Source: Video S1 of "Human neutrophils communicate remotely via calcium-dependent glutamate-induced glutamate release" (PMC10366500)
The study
The authors isolate neutrophils from the blood of healthy volunteers and use single-cell methods borrowed from neuroscience (patch-clamp recording, calcium imaging and glutamate imaging) to ask whether, and how, individual neutrophils signal to one another.

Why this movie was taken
It shows the cell preparation used for the experiments, before any patching. Freshly isolated neutrophils were plated on coverslips coated with poly-lysine and laminin, a culture the authors call semi-suspended. It is a single panel of label-free differential interference contrast (DIC) microscopy: grey levels show cell outline and surface relief, and there is no fluorescent marker. No pipette, drug or stimulus is mentioned for this movie. The file has 200 frames; the frame interval, total duration and scale are not given, and no clock or scale bar is visible in the two frames checked. The exact medium and temperature for this movie are not stated.

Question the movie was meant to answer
What do live neutrophils look like in this preparation, and how, if at all, do their shape and position change over time?

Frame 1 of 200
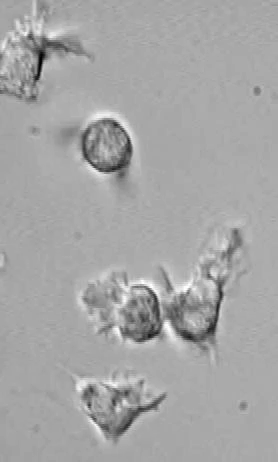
These are human neutrophils, short-lived blood phagocytes packed with granules around a lobed nucleus. They circulate as spheres and, once adherent, crawl by polymerising actin into ruffles and lamellipodia at the front while myosin II contracts the rear. Here poly-lysine holds the negatively charged cell surface and laminin offers a ligand for integrins, so adhesion alone may prime the cells without any added stimulus. The movie asks whether cells in this semi-suspended culture stay put or reshape and move, which matters for patching single cells and testing whether they signal to one another.

The cells are already in different states. One is still nearly spherical, with a smooth rim and granular interior; the blurred extensions beside it lie out of focus, so it is probably only loosely attached. The others have broken symmetry. One of the neighbouring pair keeps a rounded body but spreads a thin, ragged sheet from one side, and its partner extends a long ruffled process away from it. The two lie close enough that they may touch. Another cell is angular, drawn into pointed tips that look like adhesion points or retraction fibres, and the cell at the field edge is heavily ruffled. Polarity is evident, but one frame cannot show whether these protrusions are advancing or retracting.

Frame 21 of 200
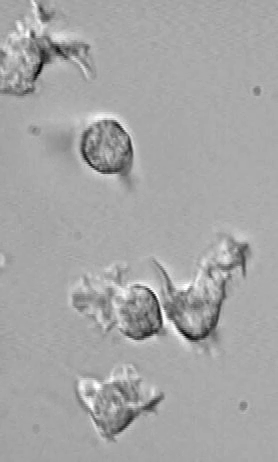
The spread neutrophils are actively remodelling their edges while their bodies stay almost in place, which answers part of the earlier question: several protrusions are advancing. The sheet of the left cell in the pair reaches further outward in ragged lobes, probably driven by branched actin assembly at its margin, yet the granular body has not followed. Its partner pushes its process slightly further out, with a newly hooked tip, and the process thickens as the body tapers into it, suggesting cytoplasm is moving forward. The spike beside its neighbour lengthens, while the fibre at the opposite end fades and shortens, as expected if rear adhesions are releasing. A clearer gap now separates the pair, so any contact was slight.

The angular cell raises a looped ruffle while its fine trailing fibre dims to the limit of visibility, by thinning or by leaving focus rather than by a clear release. The edge cell's arm splits and bends at its tip. The spherical cell's body stays put, but its out-of-focus extensions shift, so it is not inert.

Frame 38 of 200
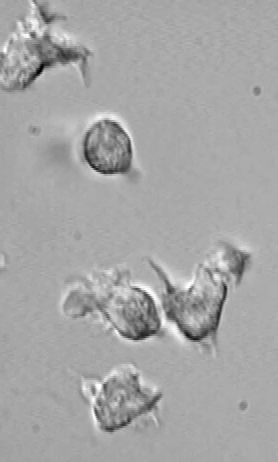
The pair's left neutrophil is now committing its body to the protrusion: its granular body, rounded before, tapers toward the sheet, while the sheet's outermost lobe swells into a smooth, rounded pad. Its rear edge shifts only slightly, so this is mostly stretching, probably cytoplasm pushed forward by rear myosin contraction as actin extends the front. Its partner's process barely lengthens; its tip loses the hook and gathers into a compact knob beyond a pinched neck, with granular cytoplasm filled up to the neck. Fine fibres at its rear are sharper again, so the rear release I inferred earlier was at best partial.

The angular cell pulls in its left side and lower point, leaving a small loop and a thin fibre behind, probably attachments that held while the cortex contracted. That fibre sharpens again along its earlier line, as expected if it stayed attached throughout. The edge cell's forked tip narrows to one spike, and the spherical cell becomes slightly ovoid without travelling.

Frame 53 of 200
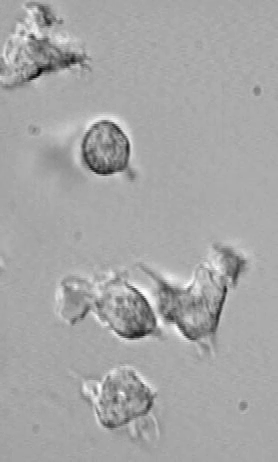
The neutrophils are redistributing protrusion around their edges more than they are travelling. In the pair, the left cell consolidates one front: its outer pad widens and advances while the ragged lobes between pad and body draw in, leaving a narrower neck. Its rear edge now creeps the same way, so the earlier stretching is becoming slight translocation, probably as rear contraction follows front adhesion.

Its partner does the opposite. Its knobbed process stalls and slips back slightly, while the flank facing its neighbour bulges and the spike there swings over and broadens at its base. Probably a second actin-rich front is competing with the first; attraction to the neighbour is possible but untested here.

The angular cell withdraws its side point and rounds up while a thin membrane loop extends below it. The edge cell loses its downward spike late in the interval, leaving short bristles, probably after the tip detached. The spherical cell barely moves, but a short stalk on its underside sharpens, by growth or by entering focus.

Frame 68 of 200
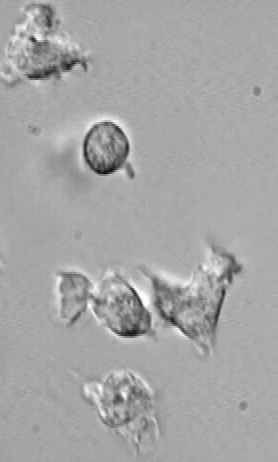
The spread neutrophils now hold their adhesions while internal tension reshapes what lies between them. In the pair, the left cell's pad stops advancing and becomes sharper-edged, while the remaining ragged lobes smooth into the body and the neck thins to a narrow stalk. Its rear still creeps forward slightly, so the pad probably acts as an anchor while myosin pulls the body toward it.

Its partner flattens into a taut triangle. The flank facing its neighbour broadens, the rear fibres gather into one tapered tail, and the original process retreats a little further, although its tip sends up a new fine spike. This supports competing fronts, with neither yet winning.

The angular cell is spreading again: its lower loop becomes a longer, ragged veil, its far rim thins, and stronger internal relief appears, perhaps nuclear lobes or a vacuole revealed by flattening. The edge cell withdraws one corner and keeps short bristles. The spherical cell stays put, its stalk now a distinct rod.

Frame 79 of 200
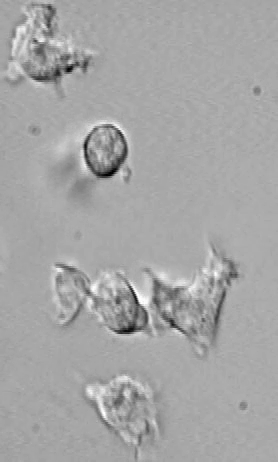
The left cell of the pair keeps drawing its body toward a pad that hardly advances: the pad's rim curves and its tip sharpens, but its outer margin stays almost where it was while the granular body edges after it. As the rear draws in, a smooth, granule-poor bulge becomes steadily more distinct there, facing the neighbour. It is probably a pressure-driven bleb or a uropod-like knob pushed out by rear myosin contraction, while short fibres still tether that end.

The partner stays almost in place. Its spike facing the neighbour shortens slightly and its original process also draws in slightly while keeping a fine upper spike, so neither front has won and nothing here suggests attraction.

The angular cell shifts into its veil: the opposite rim drops and the veil narrows to a point ending in a thin fibre, while the side knob holds. The edge cell pulls in its outer side and extends a new downward spike as its granular body begins to creep further into view. The spherical cell stays put, but its rod shrinks to a small bead, by retraction or tilting out of focus, and a new out-of-focus shadow spreads beneath it.

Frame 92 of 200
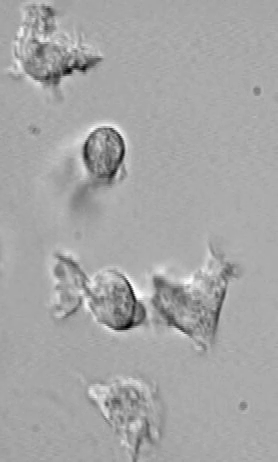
The left cell of the pair keeps creeping away from its neighbour, but its front is now being reworked rather than simply enlarged. The pad's upper corner extends while its opposite end draws up and its margin becomes irregular. A discrete round spot appears inside partway through and persists, perhaps a vacuole or a local thickening. The granular body follows slightly. The smooth rear bulge persists behind a sharp boundary without being reabsorbed, favouring a stable, granule-excluding uropod-like knob over a transient bleb, although the missing time scale leaves this open.

The partner absorbs its neighbour-facing spike into a blunter flank and shortens its rear tail, so that second front is weakening. The angular cell flattens its side knob and shows more dark internal spots, consistent with thinning. The edge cell gathers its ragged arm into one sharp point.

The spherical cell narrows and its underside blurs into the out-of-focus extension, suggesting that this extension belongs to it.

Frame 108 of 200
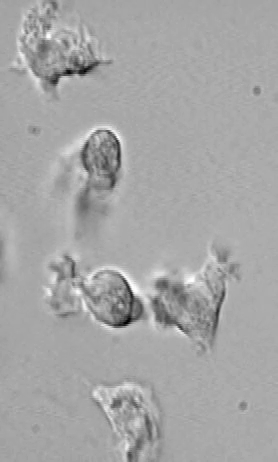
The nearly spherical neutrophil is now breaking symmetry. Its underside steadily draws out into a short, sharply bounded lobe that runs into the out-of-focus extension, which itself lengthens away from the body. The body narrows and shifts slightly the same way, so cytoplasm is probably being driven into a protrusion held above or below the focal plane. This strengthens the view that the extension belongs to this cell.

The left cell of the pair breaks up its pad early in the interval: the upper arm shortens and swings upright, and a cleft splits the pad into a forked lobe and a ragged lower one. The round spot is lost in this refolding, making a lasting vacuole unlikely. The body barely creeps on, and the rear bulge persists.

The partner's neighbour-facing flank turns lumpy without advancing, while its upper spike becomes a blunt tuft, so ruffling continues at both ends. The angular cell smooths its outline and shifts slightly toward its veil. The edge cell fills in between its arms and extends a fine tip.

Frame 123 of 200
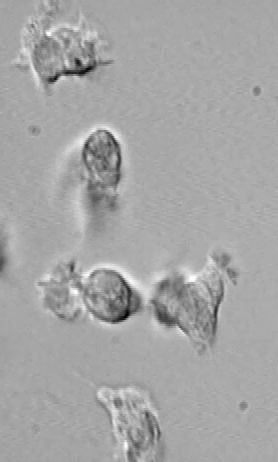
The neutrophils are mostly contracting and rounding up over attachments that still hold, with little net travel of their bodies. In the pair, the left cell's body loses its taper toward the stalk and becomes almost circular, as if cortical tension now outweighs the pull from the pad. The pad re-forms from its split parts: the upright arm shortens and folds in while a new spike grows outward, so the front is still being rebuilt. The rear bulge changes from a round knob to a blunt cone. It persists but is not rigid, and a uropod remains the likelier reading.

The partner's lumpy flank fuses into a thicker, smoother lobe, without closing the gap. Its upper tuft draws in slightly.

The nearly spherical cell's lobe blends into its body, while a ragged side process below sharpens, by growth or by entering focus. The extension below keeps its full reach and gains a pale border along one side, so it is still held out, and the change in contrast probably means it is tilting.

The angular cell pulls in its corner, drawing out a retraction fibre. The edge cell withdraws its downward spike and gathers its body behind ragged membrane.

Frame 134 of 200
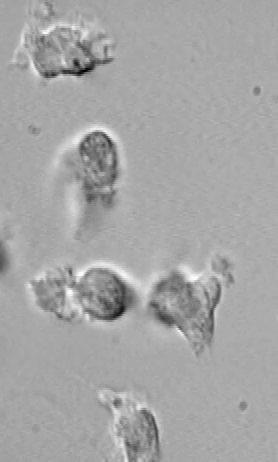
The left cell of the pair is crawling again after rounding up: its rebuilt pad advances as a broad, ragged front and the granular body follows by a similar distance, without regaining its taper. Probably actin-driven spreading and rear contraction are now better matched. The rear bulge travels with the body, as a uropod would, though it softens in outline, perhaps by tilting out of focus.

The partner shifts slightly the same way. Its neighbour-facing flank edges forward, the tail narrows and draws in, and the original process thins behind its tuft, so the weakening second front I described has recovered somewhat. The unpaired, nearly spherical cell shifts by a similar amount in the same direction, and small jolts of the whole field add to both, so this is poor evidence that the partner follows its neighbour.

The angular cell's granular body withdraws from its upper corner toward the veil side, leaving thin membrane and a fainter fibre, probably because adhesion there outlasts contraction. The edge cell draws up its lower margin while opening a looped ruffle at one side.

The nearly spherical cell forms a sharper boundary above its ragged underside, while the extension below keeps its length but begins to lose contrast at its far end.

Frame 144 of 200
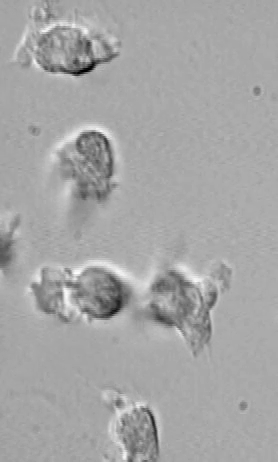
The nearly spherical neutrophil is reorganising as a polarised cell. Its hazy side extension gains texture and joins the flank, the sharp boundary above its ragged underside disappears, and the compact body tilts into a curved lobe beside this ruffled region. Cytoplasm is probably flowing into membrane coming closer to the focal plane; the extension below fades, by retraction or tilt.

In the pair, the left cell's pad stops advancing and holds its outer margin while the body edges toward it, so front and rear motion are uncoupled again. The partner gains blurred projections, one low on the flank facing its neighbour and one upward, probably out-of-plane ruffles. Contact cannot be judged through that blur. A rounded lobe bulges at the base of its original process, perhaps a bleb.

The angular cell's upper corner shrinks to a thin stalk as its body compacts. The edge cell rounds up while its side loop closes into a point. Another cell, barely in view before, raises a spike at the field edge.

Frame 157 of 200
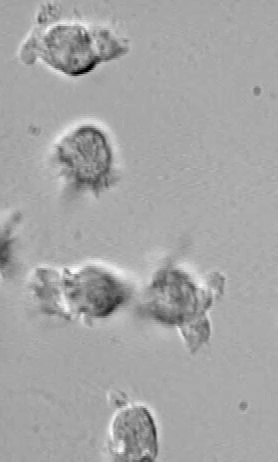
Contraction is winning over spreading in most of these neutrophils, which pull into compact bodies while small attached or ruffling remnants persist. The nearly spherical cell changes most: midway through the interval its curved lobe quickly merges with the ruffled flank, leaving one rounded granular body with a short ragged fringe, and the extension below fades. The polarised reorganisation I described did not last, probably because cortical tension drew the protrusion back in, though tilting may contribute.

The pair's partner rounds up too: its tail pinches into a narrow-necked flap, its tuft draws closer, and the lobe at the base of its process disappears, as a retracting bleb would. The left cell's pad draws in slightly at its outer margin while its body tapers into the rear cone, losing the sharp boundary; granules may be entering it, so lasting granule exclusion now looks less certain. Contact remains unclear.

The part of the angular cell still in view rounds into a smooth oval with a small knob; its fibre dims but stays in place, so that attachment probably holds. The edge cell instead keeps crawling: its arm extends, its body follows by about a tenth of a cell diameter, and its opposite process rounds into a trailing paddle.

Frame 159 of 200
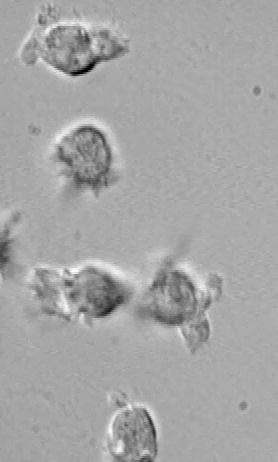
The neutrophils keep their compact shapes over this very short interval, so the rounding just described is not immediately reversed. The nearly spherical cell holds its granular body and short fringe, and the left cell of the pair keeps both its pad and its tapered rear, with no measurable travel. The angular and edge cells also hold their outlines, suggesting that cortical tension and the remaining attachments are roughly balanced for now.

The pair's partner is the exception, staying active inside a nearly fixed outline. Its internal relief rearranges, with a curved, oval profile becoming clearer near the middle of the body, probably from nuclear lobes or granule-rich cytoplasm shifting, or from a fold on the upper surface. Its blurred upward projection becomes slightly longer and more distinct, by ruffle growth or tilt toward focus. The low projection facing its neighbour persists without clearly bridging the gap, so contact remains unresolved.

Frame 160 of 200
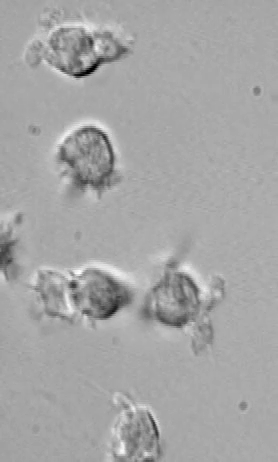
The neutrophils probably do not crawl together here. All of them shift by a similar small amount in the same direction within one frame step, which fits a stage or focus adjustment, or a break in recording, better than coordinated migration.

Differences beyond that shift suggest continued local remodelling, though refocusing may exaggerate them. The angular cell loses its smooth oval rim on one side and its small knob opens into a bent, looped ruffle, while its long, faint fibre still runs outward, so that attachment continues to hold.

The pair's partner rounds further as its flap loses its taut edge and narrows, with the link to the body less distinct, as if tension on that attachment has eased. The left cell's pad gains a crisper outline and keeps its tapered rear. A pale gap remains between the pair, giving no evidence of contact.

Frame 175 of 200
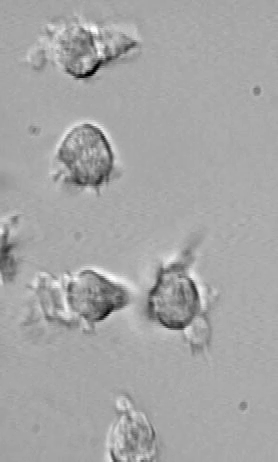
The pair's partner is redirecting its protrusion. The narrow base of its upward projection steadily widens into a ridged cap continuous with the body, while the flank facing its neighbour gains a sharp, taut edge and the low blurred projection there merges into it. On the opposite side the old tuft nearly vanishes and the flap shrinks to a small rounded knob with trailing fibres. Probably actin assembly now favours the upper side while the older attachments lose membrane to the body, although some sharpening could be the membrane tilting into focus. The new front does not point at the neighbour, and the gap stays open.

The left cell barely travels as its pad narrows and frays. Its rear cone sharpens and shows internal texture, further weakening my idea of a granule-excluding knob.

The edge cell keeps the same front: its arm broadens into a triangular sheet and advances, the body creeps after it, and the paddle trailing behind shrinks, as a withdrawing rear would. The angular cell's looped ruffle closes into a round knob and its fibre fades. The nearly spherical cell stays compact, with its fringe thinned to a few spikes.

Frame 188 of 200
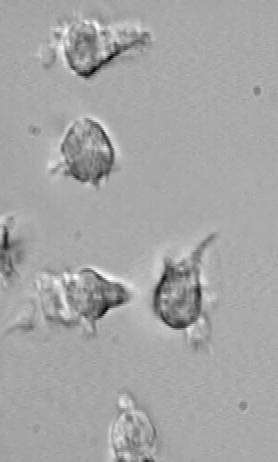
The edge cell is crawling faster: its triangular arm steadily extends while its body and the small paddle on the opposite side shift by a similar distance the same way, at about one and a half times its earlier pace per frame. The other cells do not share this shift, so it is not stage drift. Probably actin advances the arm as contraction brings up the rear, with the arm's straight, dark lower edge suggesting tension between them.

The pair's partner elongates into an urn shape. Its ridged cap opens into a horned rim, and its blurred projection sharpens into a slender arm, by growth, focus or both. The flank facing its neighbour smooths and draws back, widening the gap to almost half a cell diameter; the lower knob keeps fading. This again shows polarity without attraction.

The left cell stays in place, but its rear cone narrows into a nipple-like tip, probably by cortical contraction. Beyond its pad, a blurred patch resolves into a pointed process, perhaps a new front entering focus. The nearly spherical and angular cells change little.

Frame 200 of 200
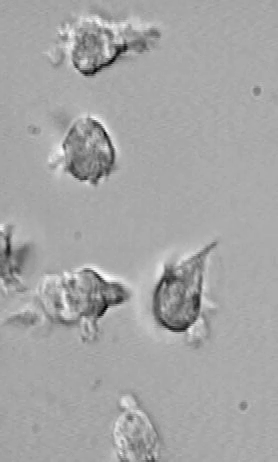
The pair's partner is turning its horned rim into a single taut front. Membrane and cytoplasm progressively fill the base of the slender arm, and the rim straightens into a line from the remaining horn to the arm, leaving the body teardrop-shaped. The arm's tip barely advances, so it is probably anchored or stiff while cortical tension draws membrane between the two points. This front still points away from the neighbour, the gap stays open and the lower knob shrinks further.

The edge cell keeps travelling, with arm, body and paddle all moving the same way. Its arm narrows and the straight lower edge kinks, so tension there has probably eased. The left cell rounds its pad, pinches its rear cone into a blunt knob and enlarges a looped flap below; it does not travel. The nearly spherical cell barely changes, while the visible part of the angular cell lengthens slightly.

Overall, these neutrophils reshape continually and move slowly and unequally: since frame 1 the edge cell and the left cell have each moved about one cell diameter in opposite directions, without any cells visibly converging. DIC cannot show whether they signal.

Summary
Neutrophils crawl by coupling actin-driven protrusion, integrin adhesion and rear myosin contraction, which in chemotaxing neutrophils depends on RhoA (PMC3808352). DIC shows only the resulting shapes, so these mechanisms are inferred. At frame 1 one cell is nearly spherical and the others are already polarised, which may reflect adhesion to the coated glass. Through frames 1–68 the spread cells rework their edges: the pair's left cell pushes out a pad joined by a thin neck, while its partner stretches between competing fronts. By frame 123 several cells contract over attachments that still hold, and the nearly spherical cell sends out a lobe that is drawn back in by frame 159. From 160 to 200 the partner drops its old attachments and becomes a teardrop, and the edge cell, creeping since about frame 60, speeds up.

Small steps add up. Comparing endpoints, the bodies of the edge cell and the left cell each move about one cell diameter, in opposite directions. The angular cell slides partly out of view, so its shift of at least half a diameter is a lower limit. The partner and the nearly spherical cell move only a quarter to a third of a diameter. A sudden common shift at frame 160 is a recording artefact and is left out. No times can be given beyond frame numbers.

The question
The movie answers it partly. Live neutrophils here are granular cells, from nearly round (frame 1) to triangular (68), compact (159) or teardrop-shaped (200), with sheets, ruffles, knobs and fibres. Shape changes continually, often reversibly. Position changes slowly and unequally: comparing frames 1 and 200 shows clear relative displacement of the edge and left cells, while the partner and the nearly spherical cell stay close to where they began. This fits semi-suspended cells that are attached but not immobilised. Speed cannot be given without scale or interval, focus changes confuse some protrusions, and only a few cells are followed, two of them cut by the field edge. The movie cannot show signalling.

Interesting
1. The left cell's pad and body move out of step across a narrow neck. The pad holds almost still from about frame 60 to 92 while the body closes on it, then pushes out by half a cell diameter by 134 while the body follows by about half as much. The pad may anchor while rear contraction pulls. Confident in the pattern, less in the cause. Test with F-actin and myosin reporters, traction force microscopy and mild myosin inhibition.

2. The pair separates: nearly touching at frame 1, almost half a cell diameter apart at 200. Their bodies part steadily as the left cell crawls away, but its rear bulge and the partner's broad flank keep the gap narrow until about 160; it opens clearly only when the partner draws that flank back. This could be repulsion after contact, or chance divergence of independently polarised cells. Separation is certain; cause very uncertain, from one pair. Test by tracking many pairs against isolated cells, with and without blocking candidate released signals.

3. The nearly spherical cell stays round for many frames, then protrudes and recompacts (108–159), without net spreading. It may be loosely attached, with failed adhesion letting cortical tension win. Moderately confident, since tilt contributes. Test with z-stacks or interference reflection microscopy, varying laminin density and blocking integrins.

